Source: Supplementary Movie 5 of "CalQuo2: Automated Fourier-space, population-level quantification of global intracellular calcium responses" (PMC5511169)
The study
The authors present software that classifies calcium responses over time in many single cells, and test it on human Jurkat T cells (engineered to express the 1G4 T-cell receptor and CD8) landing on glass coverslips with different coatings: peptide:MHC, anti-CD3 antibody, or no antigen.

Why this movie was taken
It is the negative control; the coverslip should carry biotin-BSA/BSA and streptavidin, but the final antigen step was omitted. Cells are loaded with Fluo-4 AM (grey, brighter when calcium rises). Single panel, spinning-disk confocal, 10x air objective, 37 °C. A few labelled cells were put down first to find focus; the rest were pipetted on after filming began. Ionomycin, a calcium ionophore, was added for the last 100 of 1000 acquired frames (from about 738 s). Acquisition was 0.82 s per frame; this file has 298 frames, so about 2.7 s apart, with a printed clock from 0 to 811.80 s. Scale bar 100 µm.

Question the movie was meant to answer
What does calcium do in individual T cells after they land on glass without a specific antigen: in how many cells does it change, when, and with what pattern over time?

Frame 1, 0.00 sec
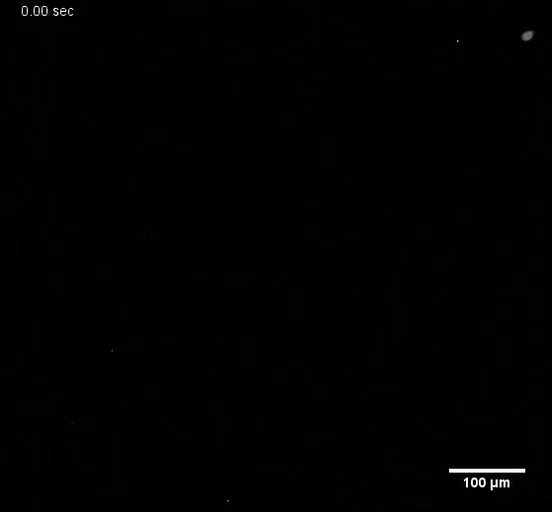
The system is a population of Jurkat T cells carrying the 1G4 receptor and CD8, each loaded with Fluo-4, which brightens when cytosolic calcium rises. In T cells generally, a receptor that binds its peptide:MHC is phosphorylated by Lck and recruits ZAP-70. Through LAT, this activates PLCγ1, which makes IP3. IP3 releases calcium from the endoplasmic reticulum, and STIM1 senses the emptied store and opens Orai1 channels in the plasma membrane, so calcium entry sustains the signal that drives NFAT.

Here the glass lacks the final antigen, so the receptor has no specific ligand. The experiment asks how much calcium signalling remains when cells merely land, touch protein-coated glass and adhere. Ionomycin, added late, bypasses the receptor and should show which cells hold working dye and can raise calcium.

At time zero the landing has not begun. A single, slightly oval, cell-sized body of about 15 µm lies near one corner, probably one of the cells put down early to find focus. It is moderately bright, but one frame cannot separate raised calcium from heavy dye loading. The few other specks are far too small to be intact cells. The rest of the coverslip is empty, so the population response has no baseline yet.

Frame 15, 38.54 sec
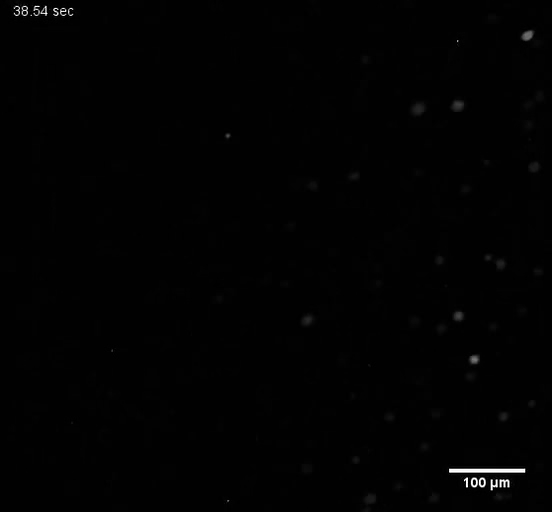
The main cell population has now arrived, carried in by fluid from the pipette. The coverslip stays essentially empty until about 30-34 s, when faint streaks appear, probably suspended cells swept along by the flow within one exposure. By 38.5 s, about forty Jurkat cells are in view, nearly all in one half of the field. A cell this size should sink only several micrometres per second, so such a sudden arrival suggests that flow carried them close to the glass.

Most of these cells look faint and soft-edged, so many are probably still above the focal plane and not yet touching the coating. Their differing Fluo-4 signals therefore mix height, dye loading and calcium, and the few brighter ones cannot yet be called responders. The early cell stays fixed, consistent with being attached. Because the others will land at different times, each response must be timed from that cell's own contact.

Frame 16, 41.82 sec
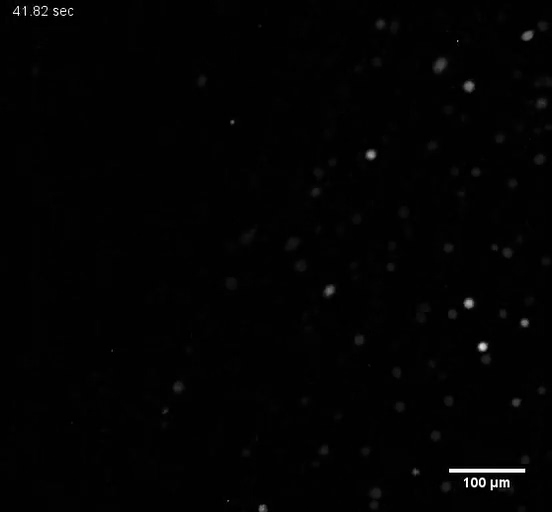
The Jurkat cells are settling toward the glass but most have not yet gripped it. Over 3.3 s many more come into view, reaching into the half that was empty, and many now have crisper edges, as expected of cells sinking into focus. Traceable cells still drift together in one direction while the early cell stays put, so residual pipetting flow is carrying them. The slowest move about 20 µm. A few apparently faster ones look stretched along the flow and probably ride higher, where flow near a wall is quicker.

Several cells have brightened, one clearly more than its neighbours. Sharper focus must contribute, but well-defined dim cells lie close to bright ones, so focus alone is unlikely to explain the spread. Uneven dye loading or calcium already raised, perhaps by handling and shear, could. With the cells still sliding, sustained receptor contact seems unlikely, so this is better treated as their pre-adhesion starting state than as a response to the coating.

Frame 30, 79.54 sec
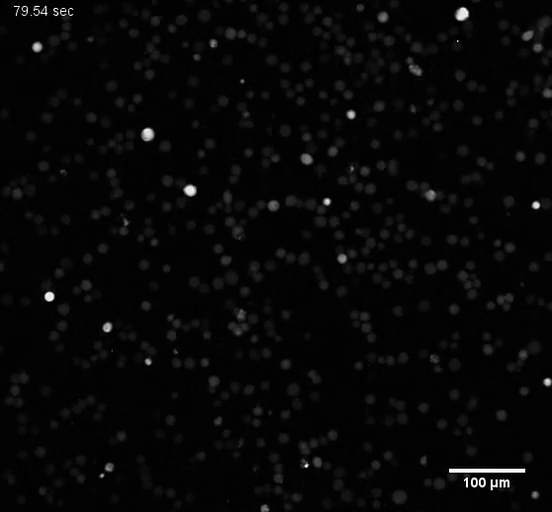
Most of the Jurkat population has now reached the glass, and the great majority of cells remain at low calcium. Several hundred cells fill the field. The common drift falls from about 6 µm/s near 42 s to below 1 µm/s by about 52 s, and only late arrivals still slide until about 66-70 s, so most cells are probably resting on the coating or weakly attached. They stay round and evenly dim, with no population-wide rise as contact begins, as expected without a receptor ligand.

Only about twenty cells, 3-4%, are bright, and they are not all alike. Two arrive bright while still sliding, one then slowing to a stop, which supports high calcium or heavy dye loading before adhesion. Another behaves differently: a slightly elongated dim cell, in place beside two neighbours since about 62 s, brightens several-fold within one frame interval near 79 s without any other cell being seen to arrive. This is the clearest true calcium rise so far, probably store release plus entry triggered by nonspecific contact or spontaneous signalling.

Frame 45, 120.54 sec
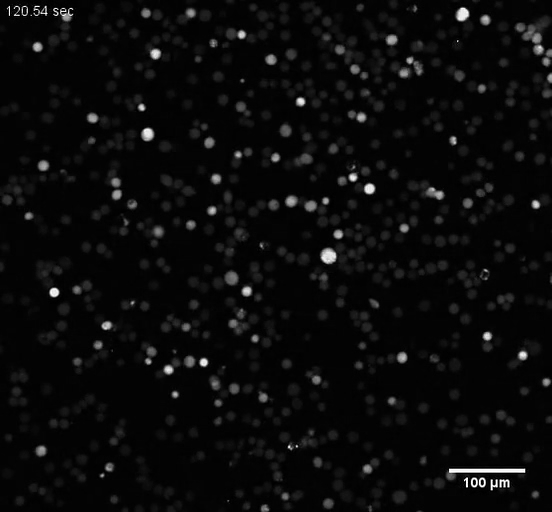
Calcium is now rising in a growing minority of settled Jurkat cells, despite the missing antigen. Until about 93 s only about twenty cells are bright, and activity is limited to isolated transients: the elongated cell that rose near 79 s has already fallen back by 91 s, and one large cell flashes at about 85-91 s. After 99 s bright cells multiply quickly, reaching roughly 80 by 120 s, while most neighbours stay dim. Many brighten in place: one goes from dim to bright between 93.5 and 102 s and stays high, and two members of the same row rise about 10 s apart. Another peaks near 107 s and is already fading.

The scattered timing argues against a shared flow or focus disturbance and suggests that each cell triggers after its own contact delay. A fast rise held for tens of seconds fits store release followed by Orai1 entry. The trigger is probably nonspecific: Jurkat cells elsewhere signalled on lipid bilayers carrying no protein ligand (PMC7859345), and close contacts that exclude CD45 are another possible route, but mechanosensitive channels or spontaneous activity remain possible.

A large bright cell drifts before slowing, so passing cells can still mimic brief spikes.

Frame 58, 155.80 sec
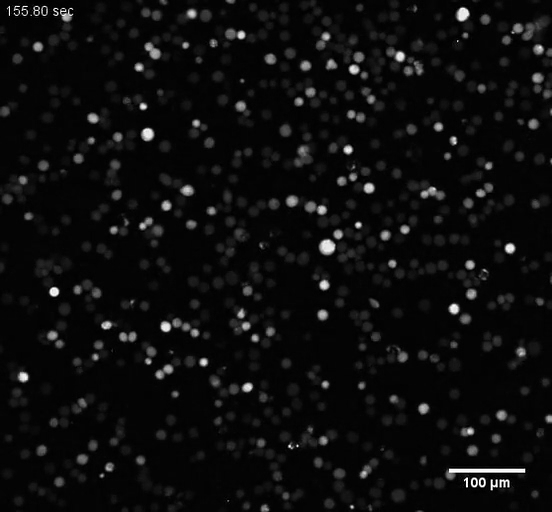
The Jurkat population has moved into staggered activation and recovery: new cells raise calcium while earlier responders clear it. The bright fraction has grown moderately, to roughly 100-120 of several hundred cells, still a clear minority.

Rises stay abrupt. The slightly elongated, stationary cell that first fired near 79 s has been dim since about 91 s and is bright again by 150 s, the first clear sign that one cell can respond twice. Decay is slower: one cell bright at 120 s dims over about 15 s, another over 20-35 s. A third, bright by 131 s, remains high at 155 s. Probably PLCγ1 signalling lasts long enough in some cells to keep Orai1 open, whereas in others it lapses and SERCA and PMCA pumps restore baseline.

New responders often sit beside persistently dim neighbours, even within rows of cells, so a spreading signal such as ATP seems unlikely; cell-by-cell triggering fits better.

The large drifting cell stopped by about 136 s but was bright beforehand, so its signal cannot be credited to settling.

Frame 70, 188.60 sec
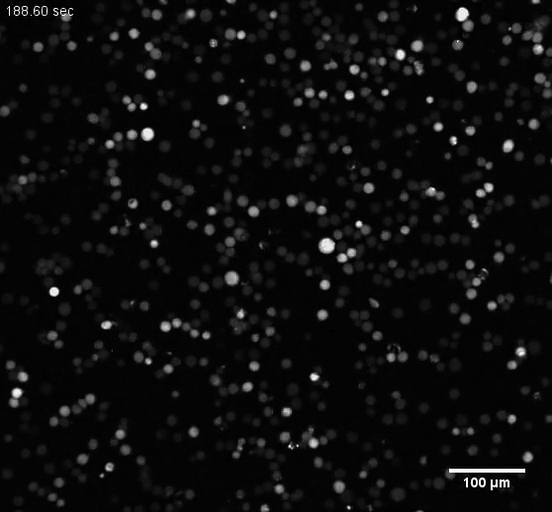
The Jurkat population is now close to a turnover balance: newly activated cells replace those recovering, so about 115-125 cells stay bright, near the highest level so far, but not the same ones. The elongated stationary cell that rose for the second time at 150 s dips near 158 s, peaks again at 161-164 s and is near baseline by 172 s. It therefore releases calcium twice within one episode of about 25 s before pumps outrun release and Orai1 entry. Other cells hold a plateau: several in one row stay high for all 33 s, and a cell that switches on by 166 s is still high at 188 s.

Two touching cells rise roughly 5-12 s apart, and several members of another row brighten by 173 s. This slightly weakens the earlier case against local spread, though shared landing time could explain it, and many close neighbours remain dim.

A few cells, such as the large one, show neither transient nor decay; heavy dye loading or lost calcium control is possible there, but they sit at the top of the display range, where a further rise could not be seen.

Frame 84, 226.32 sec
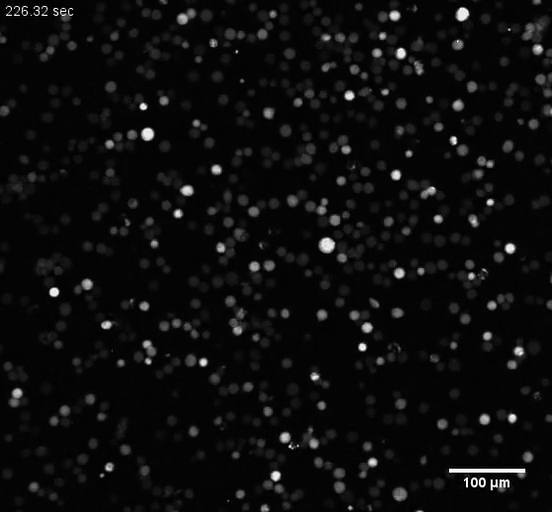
Turnover continues, with roughly 100-115 bright cells at any moment, and repeat firing becomes faster in one Jurkat cell. The elongated cell that fired near 79 and 150 s, and was dim again by 173 s, is bright from about 191 to 205 s, falls until 218 s, then jumps back by 221 s in the same place. At 218 s it was still more than twice its resting signal, so this second release came before pumps had finished clearing calcium. Probably IP3 persisted and the store held or regained enough calcium to release again. One closely spaced repeat does not establish an oscillation.

Other cells show different kinetics. One nearby switches on at about 199 s, stays high for some 20 s and is near rest by 226 s, whereas a larger cell declines gradually over more than 20 s. Two adjacent cells brighten within the same 6 s (207-213 s), again allowing local coupling, although surrounding cells stay dim. Counting bright cells in one frame therefore underestimates how many have ever responded.

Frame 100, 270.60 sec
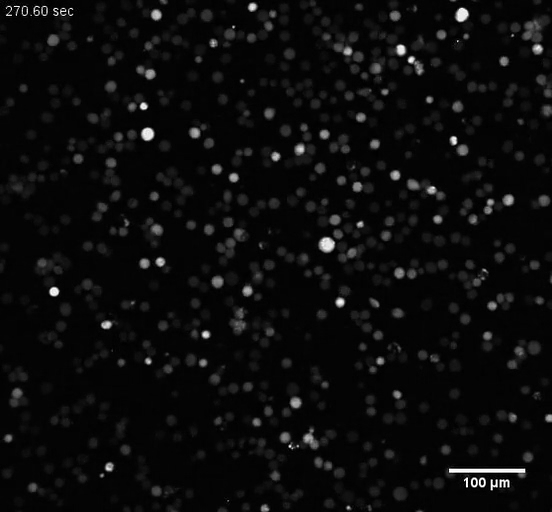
The Jurkat population stays in turnover, but recovery now outpaces activation: clearly bright cells fall by about a quarter over these 44 s, to roughly 80. Two dim, settled neighbours switch on in sequence, one by 235 s and the other by 238-241 s. The first is near baseline by 262 s, whereas the second sinks to about half by 254-256 s, returns fully to its peak by 260 s, dips again near 268 s and is bright once more at 270 s. Calcium release or entry therefore resumes repeatedly before pumps finish clearing it, as in a short run of spikes on a raised level.

Another adjacent pair fires by 256 and 262 s. Such staggered pairs keep local coupling possible, but nearby cells stay dim, so any signal is short-ranged or chance. Recovery also varies: one cell drops sharply between 235 and 241 s, another over roughly 20 s, so the earlier picture of uniformly slow decay was too simple.

First visible rises about three minutes after drift faded fit a rare, variable trigger rather than synchronous receptor engagement. The largest bright cells stay at the top of the display range, so they cannot be read as either signalling or quiet.

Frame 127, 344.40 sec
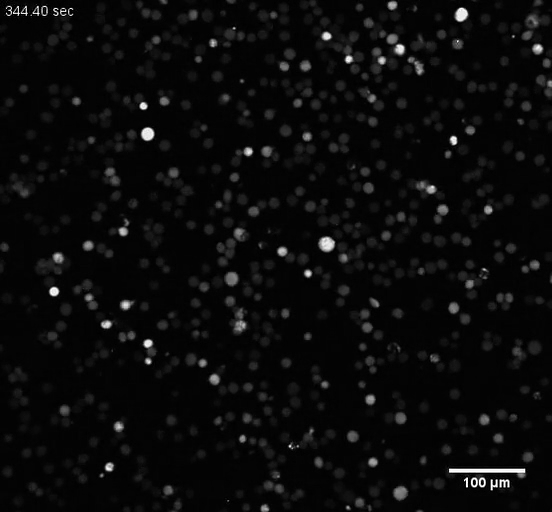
The Jurkat population keeps turning over, but recovery still seems slightly ahead of activation: roughly 60-80 cells look clearly bright, fewer than at 270 s. Resting cells keep the same faint signal, which argues against dye bleaching, so fewer cells are probably signalling at once.

Repeat firing is now better supported. A large settled cell rises by 284 s, stays up through 306 s, is dim at 319-333 s and bright again at 344 s. Another is bright at 284-295 s, dim from 306 to 333 s, then bright again at 344 s. Intervals near a minute would leave time for SERCA to refill the store and Orai1 to supply calcium, although two firings do not establish a rhythm.

The elongated cell fires yet again, bright only at about 314-325 s after roughly 70 s near rest. This is at least its fifth rise since 79 s, at intervals from about 30 to over 90 s, so the pauses in one cell are irregular. Two separate cells first brighten by 333 and 344 s, so new activation continues. Adjacent cells still fire at different times, as expected of largely cell-intrinsic triggering.

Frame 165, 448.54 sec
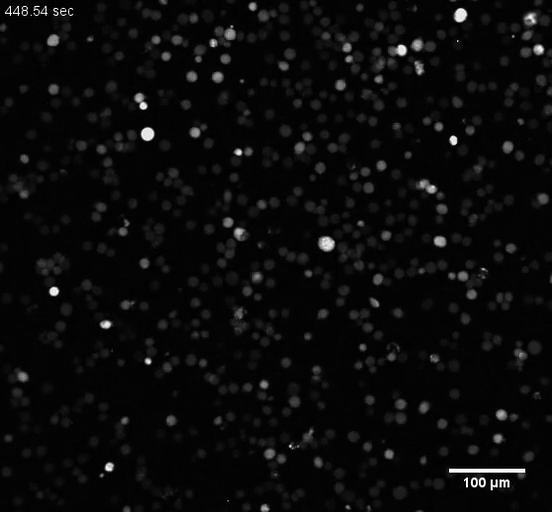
Repeat firing is now better documented than at 344 s, and recurrence rather than recruitment alone maintains the Jurkat activity. One settled cell is bright at 362-380 s, dim at 397-413 s and bright again at 431-448 s, about 70 s between rises. A small cell already bright at 344 s is dim at 380 s and refires at 397-413 s. Probably weak, continuing PLCγ1 activity maintains IP3, while store refilling by SERCA and Orai1 entry sets the pause between spikes.

Other cells differ: one is bright only at 397 s, whereas another stays high through about 380 s and then fades over roughly 50 s, as if entry gradually shuts off.

Roughly 50-70 cells look clearly bright, still a minority, and many reach only moderate Fluo-4 levels. A cell bright at 344 s fires again by 431 s, and its immediate neighbour brightens by 448 s as it dims, so local coupling remains possible, but nearby cells stay quiet.

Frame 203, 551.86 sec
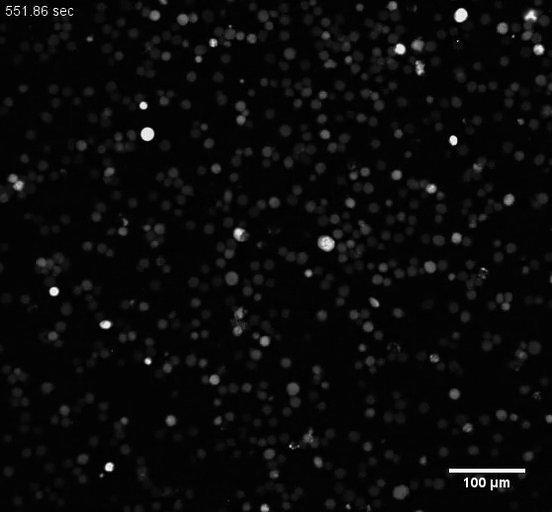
The Jurkat population is quietening. Roughly 30-50 cells look clearly bright, and most active cells reach only modest Fluo-4 levels. Resting cells keep a similar faint signal, so dye loss alone is an unlikely explanation; probably the weak, ligand-free drive to PLCγ1 is fading, leaving too little IP3 for frequent or large store release.

Individual cells still fire. One dim cell is bright only from about 528 to 538 s and has largely faded by 544 s. Another rises by 464 s, holds through 484 s, then falls to a partly raised level that persists, as if slight calcium entry continues against the pumps. Its touching neighbour brightens only by 536 s, over 50 s later, which argues against fast coupling there, although another adjacent pair is bright together at 551 s.

About a dozen of the brightest cells stay near the top of the display range throughout, where changes would be hard to see. Earlier bright-cell counts therefore overstated active signalling, because these are probably heavily loaded or damaged cells rather than responders.

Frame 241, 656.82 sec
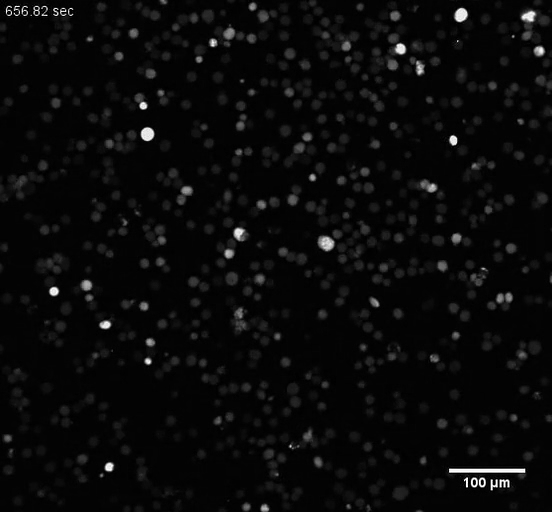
The Jurkat population has settled into sparse, low-level activity: individual cells still fire, but most sit near resting calcium. Roughly 30-50 cells look clearly bright, little different from 551 s, and about a dozen of those are the persistently bright ones. The rest have turned over, with several cells that were raised at 551 s now near baseline while others have switched on.

Response lengths still vary. One settled cell is bright at 604-620 s, falls by 639 s and is dim by 656 s, whereas another stays raised from about 571 to 590 s. One small cell near a persistently bright one fires three times: briefly at 563-566 s, again near 582 s, then from 624 s, after about 30 s at rest. In this third episode it stays raised through 656 s with peaks at about 626, 643 and 654 s, while its touching neighbours hardly change. Such repeats suggest refilled stores and continuing weak IP3 production, so the ligand-free drive has probably faded to a low level rather than ended. The quiet neighbours favour cell-intrinsic firing over short-range coupling.

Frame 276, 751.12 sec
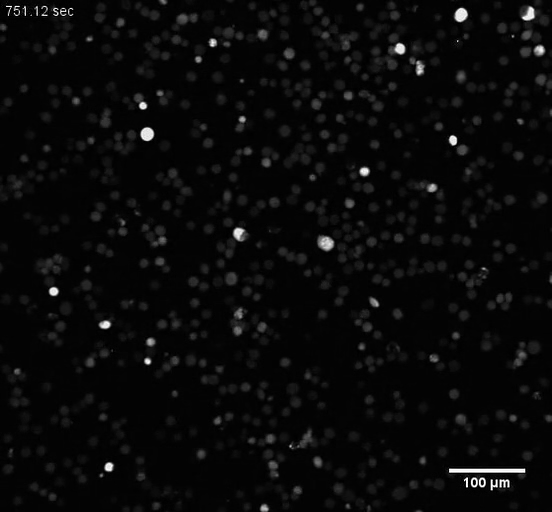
The Jurkat population remains in sparse, cell-by-cell activity and has fallen a little further, to roughly 20-30 clearly bright cells, of which about a dozen are the persistently bright ones. Ionomycin was due from about 738 s, yet at 751 s there is no population-wide Fluo-4 rise. Elsewhere it usually raises calcium within seconds to tens of seconds of reaching cells, so it has probably not yet mixed down to them; whether the dim cells can respond is still untested.

Spontaneous signalling continues. One cell is bright from 672 s, weaker by 708 s and near baseline by 718 s, while another flashes only around 718 s. A third rises at about 690 s and stays raised through 751 s, but not steadily: it peaks five times, near 695, 710, 724, 736 and 751 s, about 14 s apart. That regularity looks like a fast oscillation, probably repeated IP3-receptor release on top of Orai1 entry. It began over 40 s before the planned addition, so it should not be counted as an ionomycin response.

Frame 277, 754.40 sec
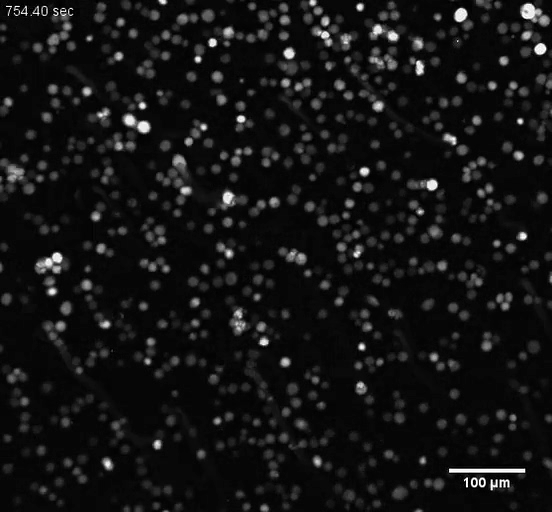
Ionomycin has probably just reached the Jurkat cells, and nearly the whole population is raising calcium together. Within 3.3 s the typical dim settled cell rises to about 2.3 times its resting Fluo-4 signal, and three-quarters gain at least half again, many without moving, including members of a tight cluster that are now bright. This synchrony contrasts with the scattered, cell-by-cell firing before. Ionomycin carries calcium across membranes, so it probably leaks calcium from the endoplasmic reticulum and lets it in from outside, with emptied stores opening Orai1 as well. Most cells are only moderately brighter, so the rise is probably still under way. Cells toward one side of the field gain more than those toward the other, as if ionophore reached them slightly earlier.

Faint streaks and displaced cells show that fluid was injected at the same moment, so shear may contribute. Four of about twenty persistently bright cells, including the largest, have left their places while about 94% of dim cells stayed, which suggests that those four were poorly attached. Some that remain grow brighter still, so they were not at maximal calcium. The dim cells evidently held working dye, so their earlier silence was mostly real.

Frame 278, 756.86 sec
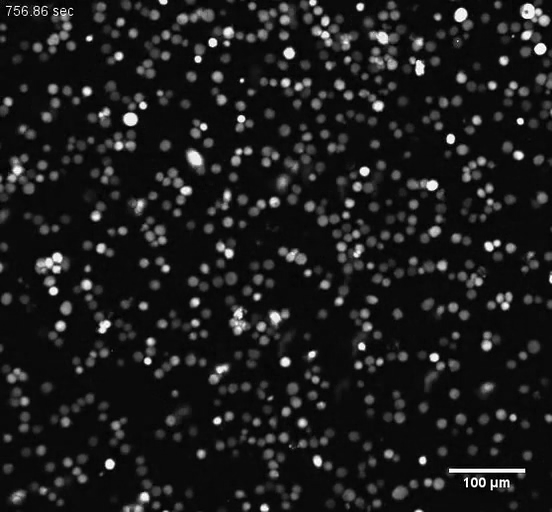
The Jurkat population keeps raising calcium, and the gain over these 2.5 s is nearly as large as the first jump seen at 754 s: the typical settled cell brightens by about half again, to some 3.5 times its resting Fluo-4 signal. Almost every cell that stayed in place takes part, including a compact cluster, an adjacent pair and the large dim cells. Ionomycin is probably still partitioning into membranes, so calcium leaks from the stores and enters from outside faster than the SERCA and PMCA pumps can remove it. Cells that lagged at 754 s are catching up, which fits slightly later exposure; unequal dye loading may explain the remaining spread.

Flow is still dislodging weakly held cells: a persistently bright cell has left its neighbour, and one member of a short row is gone. Long streaks have given way to shorter blurs, so the flow is probably slowing. Bright, elongated bodies and clumps now sit in previously empty places; these are carried-in cells and should not be counted as new responders.

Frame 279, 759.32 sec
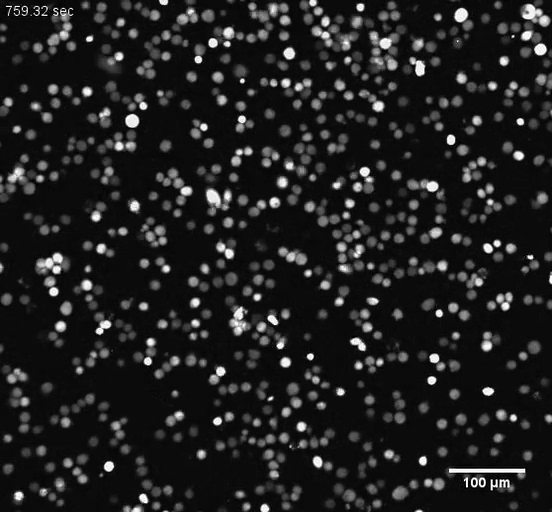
The attached Jurkat cells are still raising calcium, but more slowly: over 2.5 s the typical cell that stayed in place gains about another fifth, reaching roughly four times its resting Fluo-4 signal. The large dim cells and most members of a tight cluster share this smaller gain, whereas the brightest members are at the top of the display range. The fast first phase of the ionomycin rise therefore seems to be slowing, probably because calcium entry and store leak are coming closer to balance with pump removal.

Loose cells are also resettling. Several blurred bodies have sharpened into compact bright cells at almost the same spots, while one large elongated body still travels nearly 60 µm. These cells look brighter than most attached neighbours, perhaps because they met concentrated ionomycin in suspension or were bright before being dislodged; they are not new responses on the glass. Some "clumps" noted at 756 s now resolve into single cells, so they were partly motion blur.

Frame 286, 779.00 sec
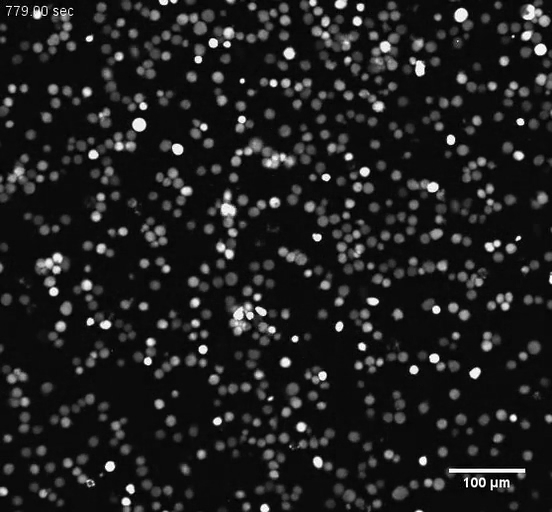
The attached Jurkat cells level off on ionomycin and then begin a slow decline. Fluo-4 in cells that stay in place is flat from 759 to about 767 s at roughly four times rest, then slips by about 5% by 779 s; half of the cells are lower and few are higher, and none of this approaches the earlier dim state. Continued ionophore leak, probably with Orai1 entry through emptied stores, at first matches SERCA and PMCA removal, unlike the brief spontaneous transients that pumps could clear, and removal may now be gaining slightly. The persistent spread in brightness fits uneven dye loading, though cells may also reach different calcium levels.

The brightest cells are still mostly loose. Several slide tens of micrometres past stationary neighbours, quickly at first and then more slowly as the flow weakens, so calling them resettled at 759 s was premature. Other carried-in cells lodge against attached ones, forming bright clumps by 763-765 s; these are arrivals, not local calcium responses.

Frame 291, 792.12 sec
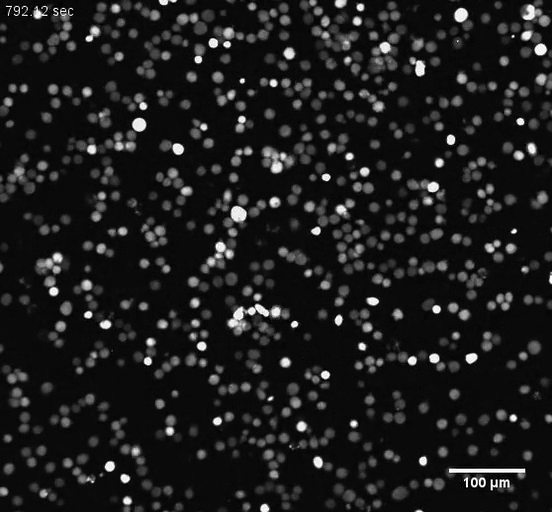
The attached Jurkat cells are losing calcium signal slowly: over 13 s the typical settled cell falls by about 8%, and two-thirds of cells fall by more than 5%, while almost none rises. The decline is uneven. In the compact cluster some members barely change and others lose about a fifth, and one member of the short touching row loses over a third. The large dim cells had also risen several-fold and are now declining, so they did respond, and low dye loading probably explains their faintness. About 38 s after the shared rise began, calcium removal seems to be overtaking entry and leak, although cells remain well above rest.

The other changes are in where loose cells lie. One bright cell glides about 20 µm at a nearly steady 1.5 µm/s, so flow still moves unattached cells. Another bright cell slides in and stops against dim attached cells by about 790 s, mimicking local activation. A bright clump becomes one large, sharply rounded body by 784 s, shifted roughly 12 µm, then stays put. It is probably a large cell or tight aggregate settling into focus rather than new calcium signalling.

